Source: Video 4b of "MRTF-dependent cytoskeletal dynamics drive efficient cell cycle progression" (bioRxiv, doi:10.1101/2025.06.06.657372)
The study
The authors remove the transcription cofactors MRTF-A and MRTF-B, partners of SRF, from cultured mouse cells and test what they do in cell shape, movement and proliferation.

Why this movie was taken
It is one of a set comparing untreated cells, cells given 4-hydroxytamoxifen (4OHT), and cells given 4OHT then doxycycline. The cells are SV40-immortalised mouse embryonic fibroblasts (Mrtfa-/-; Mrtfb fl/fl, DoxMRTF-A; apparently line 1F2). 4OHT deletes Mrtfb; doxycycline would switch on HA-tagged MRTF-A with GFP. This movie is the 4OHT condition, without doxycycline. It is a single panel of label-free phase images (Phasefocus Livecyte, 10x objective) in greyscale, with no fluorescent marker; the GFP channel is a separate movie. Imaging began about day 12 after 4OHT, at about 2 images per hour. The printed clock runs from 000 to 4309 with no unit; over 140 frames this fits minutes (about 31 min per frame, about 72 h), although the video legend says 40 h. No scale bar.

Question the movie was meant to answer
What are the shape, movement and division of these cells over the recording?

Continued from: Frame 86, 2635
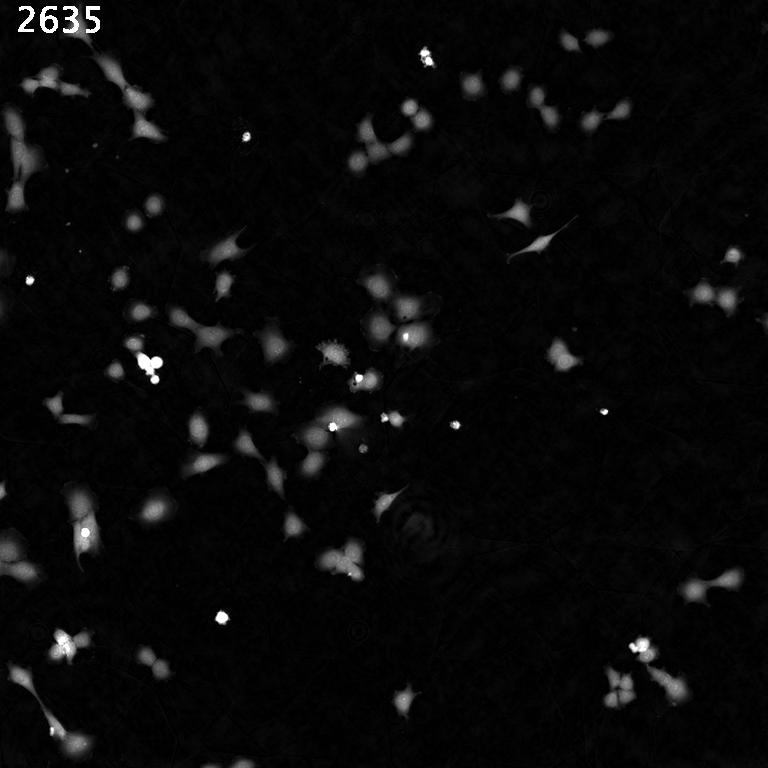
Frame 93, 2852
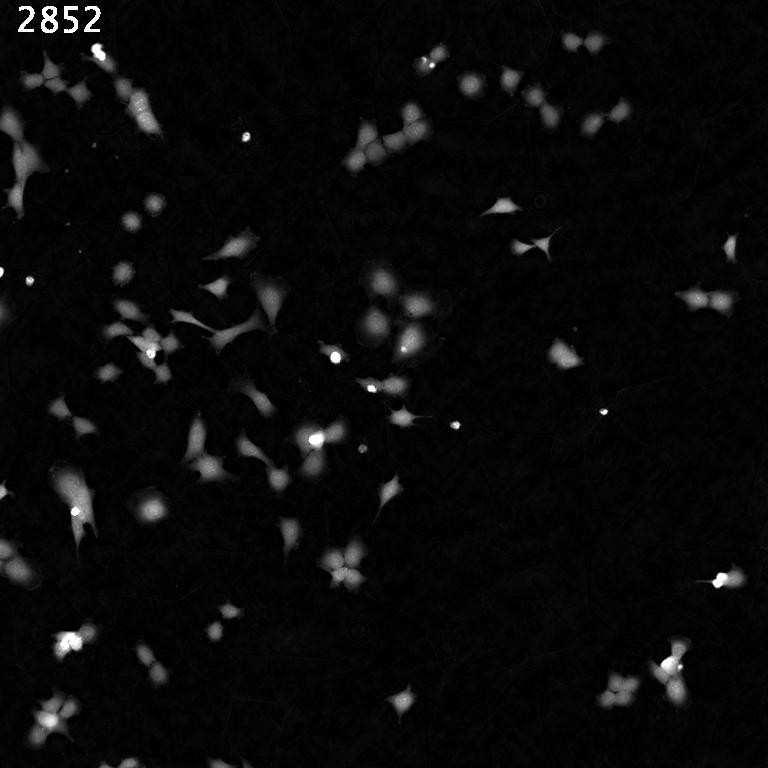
The mitotic wave continues, and it settles two earlier questions. The repeatedly condensing compact cell at lower left was heading for mitosis: it smooths into a sphere at 2697, is two bodies at 2728 and has two spread daughters by 2790. The spike-fringed central cell also rounds by 2790 and cleaves by 2821; one daughter re-spreads before the other. The right-hand spindle follows the same timetable, its daughters already polarised but still linked at 2852. Fast re-adhesion therefore persists despite weak spreading elsewhere.

Dense spheres in the left cluster flatten into a crowded rosette by 2728, supporting mitosis. In the lower-left chain, the long-tethered cell is reeled in by 2697; two spheres appear by 2728, then a compact multicellular group forms, so contraction and poor dispersal both build clusters.

The central cell covering the granular body rounds at 2728 with that body beside it, weakening engulfment and favouring surface attachment, before apparently dividing.

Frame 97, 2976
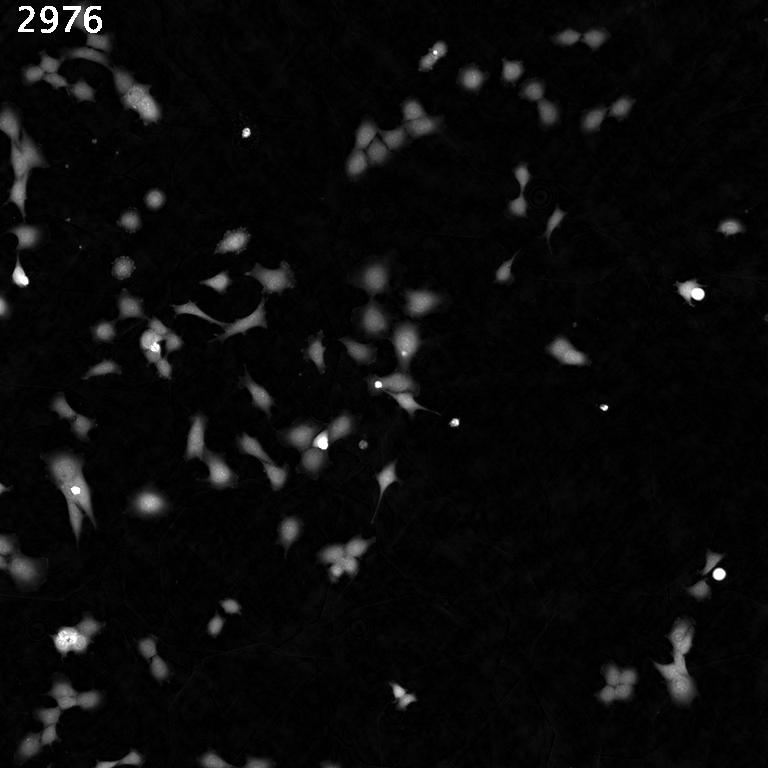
Mitoses continue at a modest pace, and the fastest divisions fit inside one frame interval. The isolated upper-right spindle is spread at 2852, two spheres at 2883, and two re-spread daughters joined by a thin bridge at 2976. The lone lower spindle is two spheres at 2945 and already spreading a frame later. Lower-right and left-edge cells also divide. At right, a sphere appears in each of two small groups at 2976, probably new mitoses.

Sister recovery varies. The spike-fringed cell's slower daughter stays rounded to 2883, spreads by 2914 and parts from its sister by 2976, so its delay was not death. The right-hand spindle's linked daughters also separate, and the lower-left cluster loosens into a chain.

Adhesion and tension are also being rebalanced without division: the large central-left cell retracts its tail and broadens with short spikes. The lower-left dense mass keeps a granular core among several piled cells and does not visibly divide. It gathered where the footprint-leaving cell collapsed, so a corpse held among living neighbours is a likely reading. A left-edge daughter reaches a small condensed body that had lain still for hours, and by 2976 covers it, so corpse uptake is possible.

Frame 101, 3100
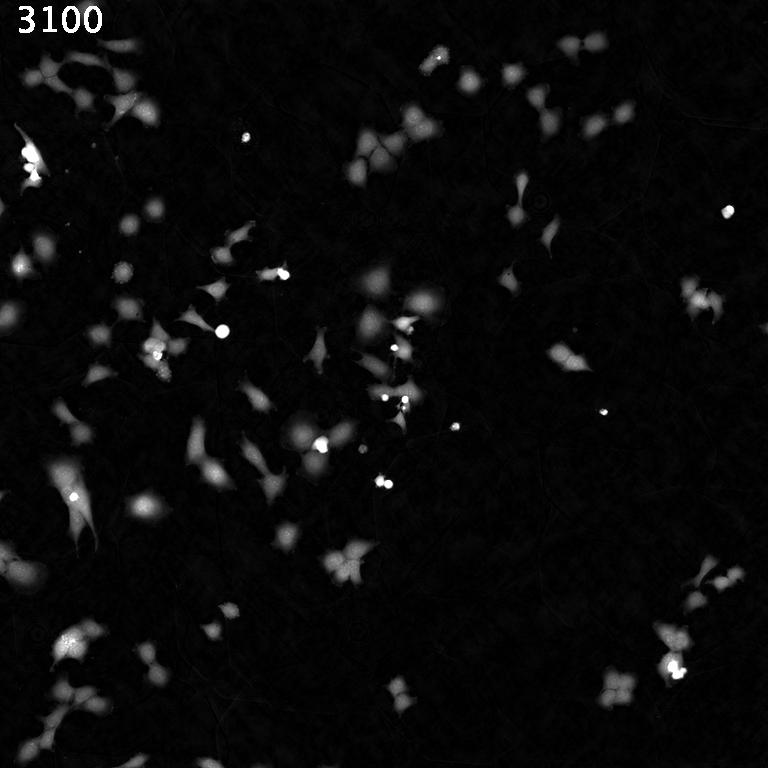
The population's mitotic burst intensifies, and neighbours enter division in sequence. Left of the centre, the spike-fringed cell is a sphere at 3038, two bodies at 3069 and re-spread daughters by 3100. The nearby large spiky cell rounds one frame later and is already spreading at one end by 3100, with a dense body, probably its sister. A third cell rounds at 3100 while still touching its partner. Shared ancestry probably explains this staggering, although local cues are possible.

Both right-hand spheres from 2976 were mitotic: each is a doublet by 3007 and its daughters later re-spread. The tailed spindle follows by 3100, and left-edge chain cells also divide.

The central cell carrying the granular body forms an unusually large sphere at 3038, then several lobes with specks before small cells re-spread. Blebbing during cleavage is likely, but abnormal division remains possible.

The left-edge daughter that covered the condensed body stretches into a spindle at 3007 and re-spreads by 3069. No separate body is left on the substrate, and the cell now holds a dense core, which supports corpse uptake. In other work, fibroblasts engulf dying cells without being professional phagocytes (PMC5712531).

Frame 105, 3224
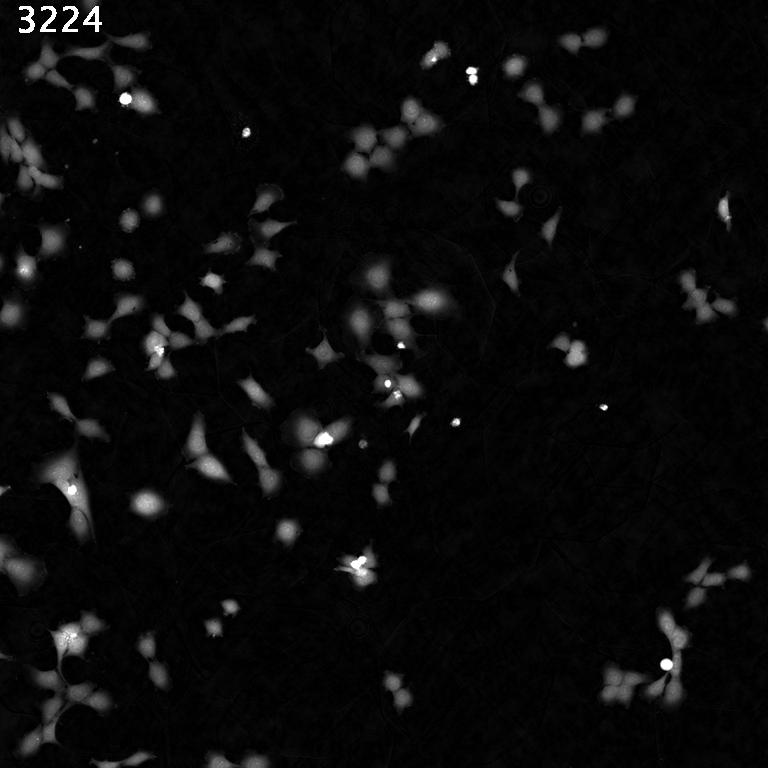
The population keeps dividing, and cells in contact again round up almost together. The four-cell rosette below the centre collapses by 3131 into a dense mass, resolves into several spheres by 3193 and is sending out spiky edges by 3224. Near-synchronous mitosis of related cells is likely, but the overlap hides the daughter count, so shared contraction remains possible. The upper-left dense group likewise flattens into about six packed cells.

The sphere left of centre becomes a doublet at 3131, and one daughter has crawled free by 3162, so cleavage, re-adhesion and polarisation all fit within about an hour. The spiky cell's dense companion also re-spreads by 3131, confirming it as a sister. By contrast, the doublet below the centre spreads but stays paired. The compact cell near the top is a sphere at 3193 and two bodies at 3224, and two more spheres suggest further mitoses.

The condensed cell at far right re-spreads as one, so its rounding was reversible. A dense body between three spread cells persists, possibly dying.

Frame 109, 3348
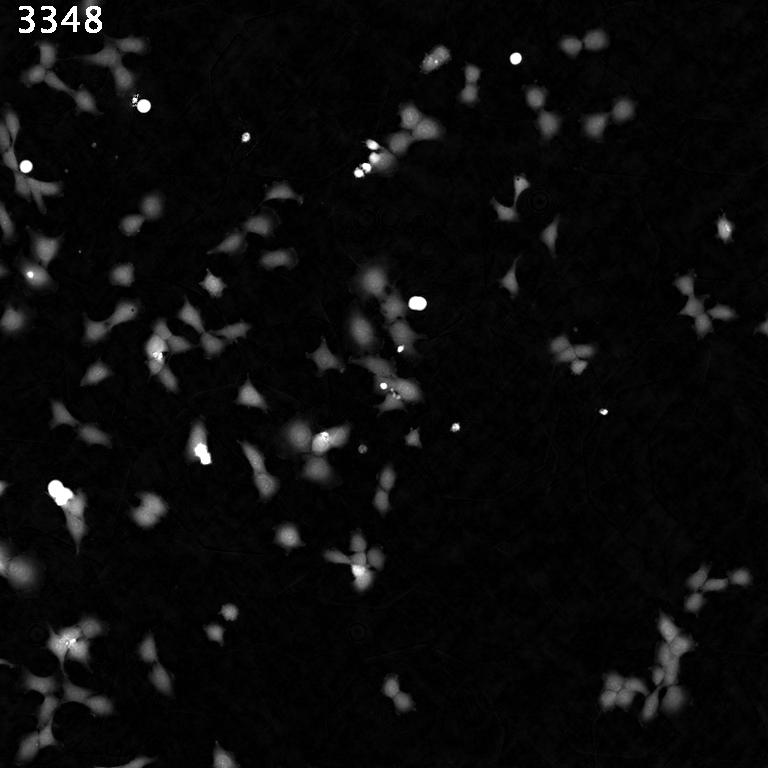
The mitotic wave continues, with relatives dividing almost together. In the packed upper-centre group, two cells are spheres at 3317 and each is a doublet by 3348; one of the right-hand trio goes from sphere to doublet by 3286, leaving four cells.

Recovery after cleavage varies. The isolated broad cell at lower left and the lower member of a nearby tapered pair are both spheres at 3255 and doublets at 3286. The first pair is re-spreading by 3317, while the second is still dense at 3348, probably because its cortex relaxes or its adhesions reassemble later. The large left-hand cell collapses into a lobed mass after smaller dense bodies multiply beside it, so mitosis and fragmentation both remain possible.

Of 3224's spheres, the lower-right one divided, but the upper-left one breaks into specks beside a newly rounded neighbour, so it was probably dying. The dense body between three cells partly flattens, weakening my suggestion that it was dying.

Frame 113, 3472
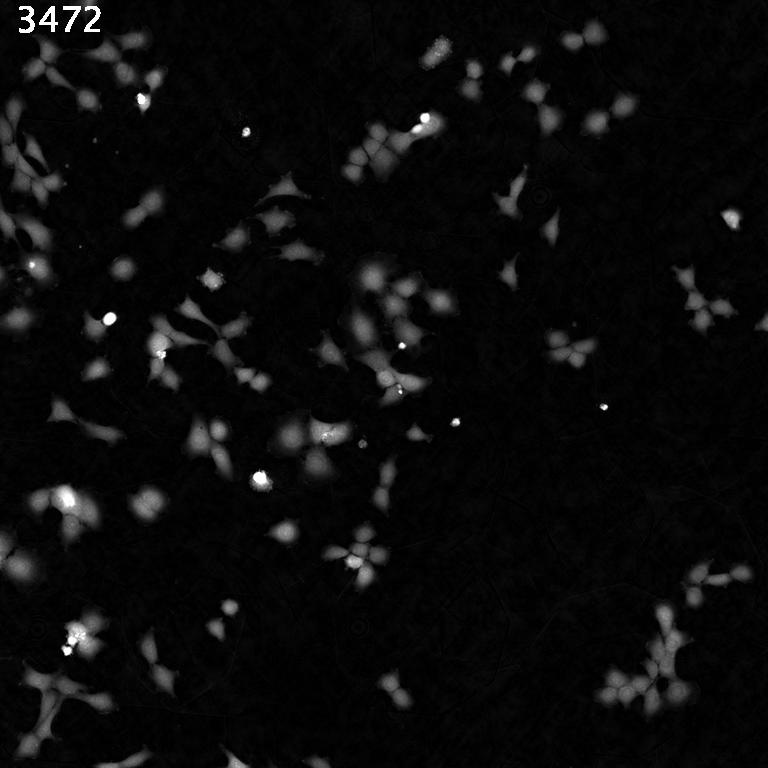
Mitoses continue in a shrinking share of the growing population, and cleavage is more uniform than recovery. The isolated triangular cell left of centre is a sphere at 3379, two bodies at 3410 and two re-spread daughters by 3472; one flattens a frame before the other. The spheres near the centre and at the top are doublets at 3379 and spreading by 3410. The central daughters then part, while the upper pair keeps a thin link. One member of the upper-centre trio rounds at 3441 and has probably cleaved by 3472.

The dense doublet on the elongated cell at lower left recovers slowly: one daughter spreads by 3410, the other only by 3472. The nearby lobed mass resolves into about four spheres at 3410 that flatten into a cluster, favouring near-synchronous mitosis over fragmentation.

A tapered pair below the centre behaves differently. Its lower cell roughens by 3441, probably through blebbing, and by 3472 both have collapsed into one dense, granular body. Contractile reeling-in followed by rounding is likely, but death remains possible.

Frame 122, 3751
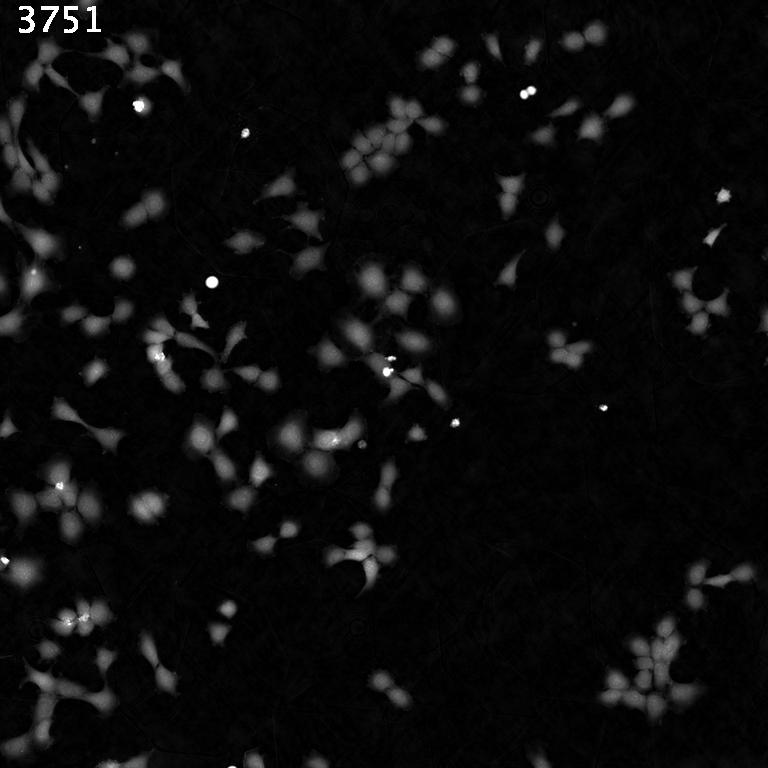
The population keeps dividing, and sisters again divide in staggered order. In an upper-right pair, one cell is a sphere at 3596 and two re-spread daughters by 3658; the other is still spread at 3720 and a doublet by 3751, so sister cycles can drift by about two and a half hours. The compact cell below the centre condenses at 3596, cleaves by 3658 and spreads by 3720, and the far-right cell divides and its daughters move apart.

Division without dispersal still builds clusters. Dense cells in the upper-centre group become several spheres by 3534, then flatten into a tightly packed sheet, while the four-cell rosette to the right barely moves.

The collapsed tapered pair has become two spread cells by 3534, so my suggestion of death there now looks wrong; reversible contraction is likely, though the overlap could hide a division. A roughened cell left of centre smooths into a sphere by 3751, probably entering mitosis.

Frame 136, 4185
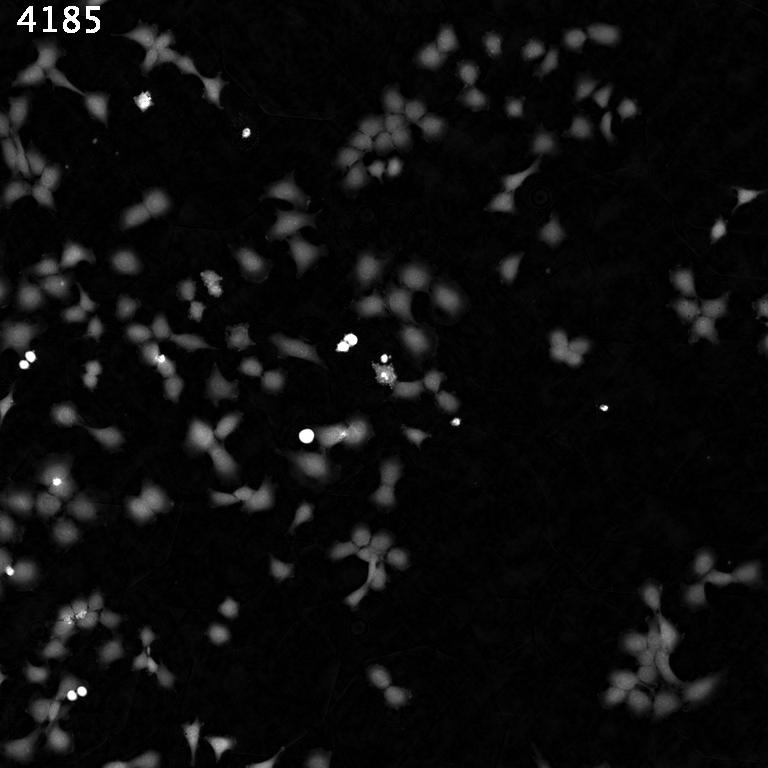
Division continues, but far less often per cell: only one or two round, mitotic-like spheres appear per 100 cells per hour, about a third of the early frequency. Crowding, slower cycling or a growing share of arrested cells could each explain this.

The smooth sphere left of centre at 3751 was an ordinary mitosis with poor recovery. It is two bodies by 3782 and two adjoining re-spread daughters by 3844, but both roughen by 3906 and stay knobbly to 4185. Cleavage is therefore fast here while the cortex remains unstable, probably through persistent blebbing over weak adhesions.

Elsewhere roughening comes before cleavage: a compact cell near the left edge is rough at 3968 and 4030, two spheres at 4123 and a paired, re-spread doublet by 4185. One end of the nearby linked pair roughens at 3906 but smooths by 3968, so cortical blebbing can also be transient.

The upper-right doublet re-spreads by 3813, and further divisions leave a loose group of small cells there. The cells below the left-centre trio instead end as a tight chain after one rounds at 3813, so dispersal still varies. At 4185 a doublet and a sphere among the large central cells, and doublets toward the left, show mitosis persisting late.

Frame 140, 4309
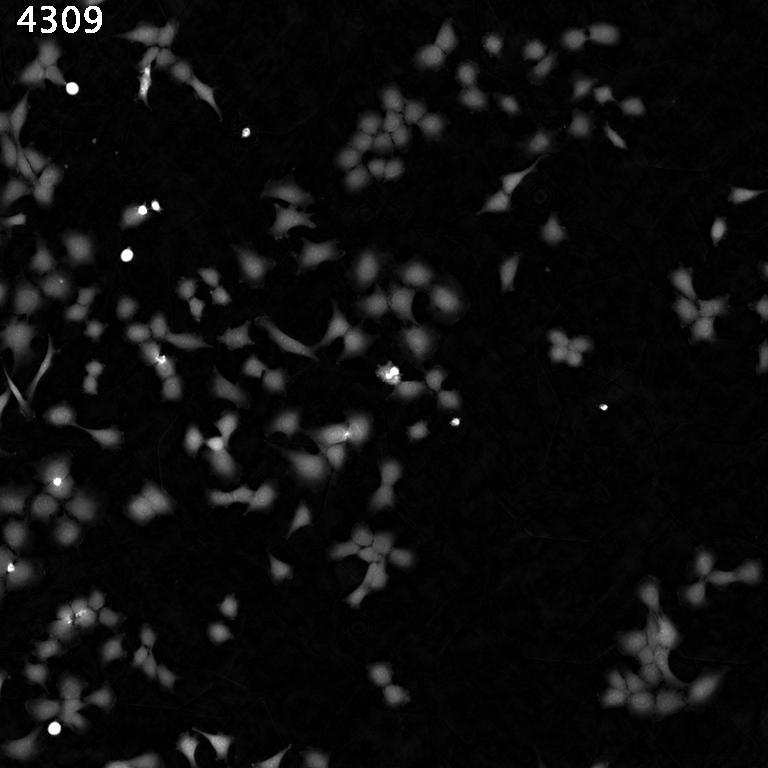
Individual mitoses are still fast as the recording ends, although they are spread thinly over a larger population. The central sphere is two bodies at 4216 and spreading daughters by 4247; the left-centre trio's member is a sphere at 4247, a doublet at 4278 and re-spreading by 4309, leaving four touching cells. Three new spheres at left and a fresh doublet in the upper-left pair suggest that more divisions are under way.

Daughters still diverge after similar cleavage. The left-edge sisters become long, slender spindles, while the four-cell rosette at right barely moves.

Roughening again proves reversible. The knobbly left-centre sisters born at 3782 smooth and spread as two separate cells by 4247, nearly eight hours after cleavage. The knobbly upper-left cell elongates as one and joins the chain, probably as blebbing subsides and adhesions reform. The granular central cell stays condensed, so death remains possible there.

Overall, proliferation and cytokinesis persist, but spreading and dispersal are uneven. Without a genotype for each cell, escapers may contribute, and without controls in this view these traits cannot be assigned to MRTF loss.

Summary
These fibroblasts divide by rounding under cortical tension, cleaving and re-adhering, and then use actin-driven fronts and myosin-driven rear retraction to separate. At 000 the cells are sparse, mostly compact and weakly polarised. The first rounded cells have become re-spread daughters by 372, and the central broad cell divides between 806 and 930. Mitoses then recur to 4309, often within a few hours of each other in sisters. Sphere to doublet usually takes one or two frames, while full recovery takes from one frame to nearly eight hours (3782 to 4247). New mitotic-like spheres become rarer per cell, late intervals having about a third of the early frequency.

Daughters diverge in behaviour. Some repolarise as crescents and part (1302, 2015, 2325), while others stay in contact, building packed clusters by 3224 and 4309. Tethered cells can be reeled together (1767, 2108, 2697), and many cells round or bleb and re-spread without dividing. A minority collapse and probably die, although several suspected deaths proved reversible; neighbours later capture some of the dense bodies. An approximate count rises about fourfold, from about 44 to about 186, leaving patches of crowding beside largely empty substrate.

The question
The movie answers this largely. Shape is varied: compact, weakly spread cells coexist with spindles, crescents and a few broad cells (000, 1705, 2449, 4309). Movement is weak and uneven: some daughters separate and crawl, but many stay near their birthplace, and the rosette at right barely moves from 3472 to 4309. Division is real but slow overall, the count doubling in about 30 hours after the first ten, if the clock is in minutes.

The companion movies give context. Untreated cells (Video 3b) start at a similar density but are broad and polarised, move about five times farther over five hours while sparse (rough tracking), and reach near confluence. Cells given doxycycline (Video 5b) start equally slow, then spread, speed up and fill about 44% of the field by 4309, against about 18% here. The GFP movie of the present condition (4a) shows no fluorescent cells, whereas the doxycycline one (5a) does, so leaky MRTF-A is not evident. These contrasts fit a role for MRTFs, but they are single fields, and Mrtfb deletion is unverified cell by cell. Escapers could account for some of the proliferation.

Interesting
First, some lineages pack into cohesive islands while others disperse. The upper-centre group grows from two cells at 1705, joined by the daughters of a neighbour around 2635, to about a dozen at 4309. This could mean stronger cell–cell adhesion or weak traction. I am confident of the pattern, not the cause. Cadherin staining, traction microscopy and Mrtfb genotyping would test it.

Second, living cells collect corpse-like bodies. The left cluster takes up a speck-ringed body at 1953 and still carries it at 4309; a left-edge cell covers a dense body at 2976 and keeps a shrinking dense spot through its own division near 3999. Fibroblasts can engulf dying cells (PMC5712531), but surface attachment is not excluded. I am confident of capture, less of engulfment. An apoptosis dye with a lysosomal pH reporter would test it, and comparing genotypes would show whether MRTFs matter.

Third, lineage output is unequal. Sisters born at 589 divide again at about 1457–1488, roughly 14–15 hours later, whereas a lower pair born at 2728 neither divides nor disperses through 4309, about 26 hours, and another born at 2945 does neither for about 23. Mixed deletion or emerging cell-cycle arrest could explain this. I am confident of the difference; lineage tracing followed by MRTF-B staining and FUCCI would test the cause.

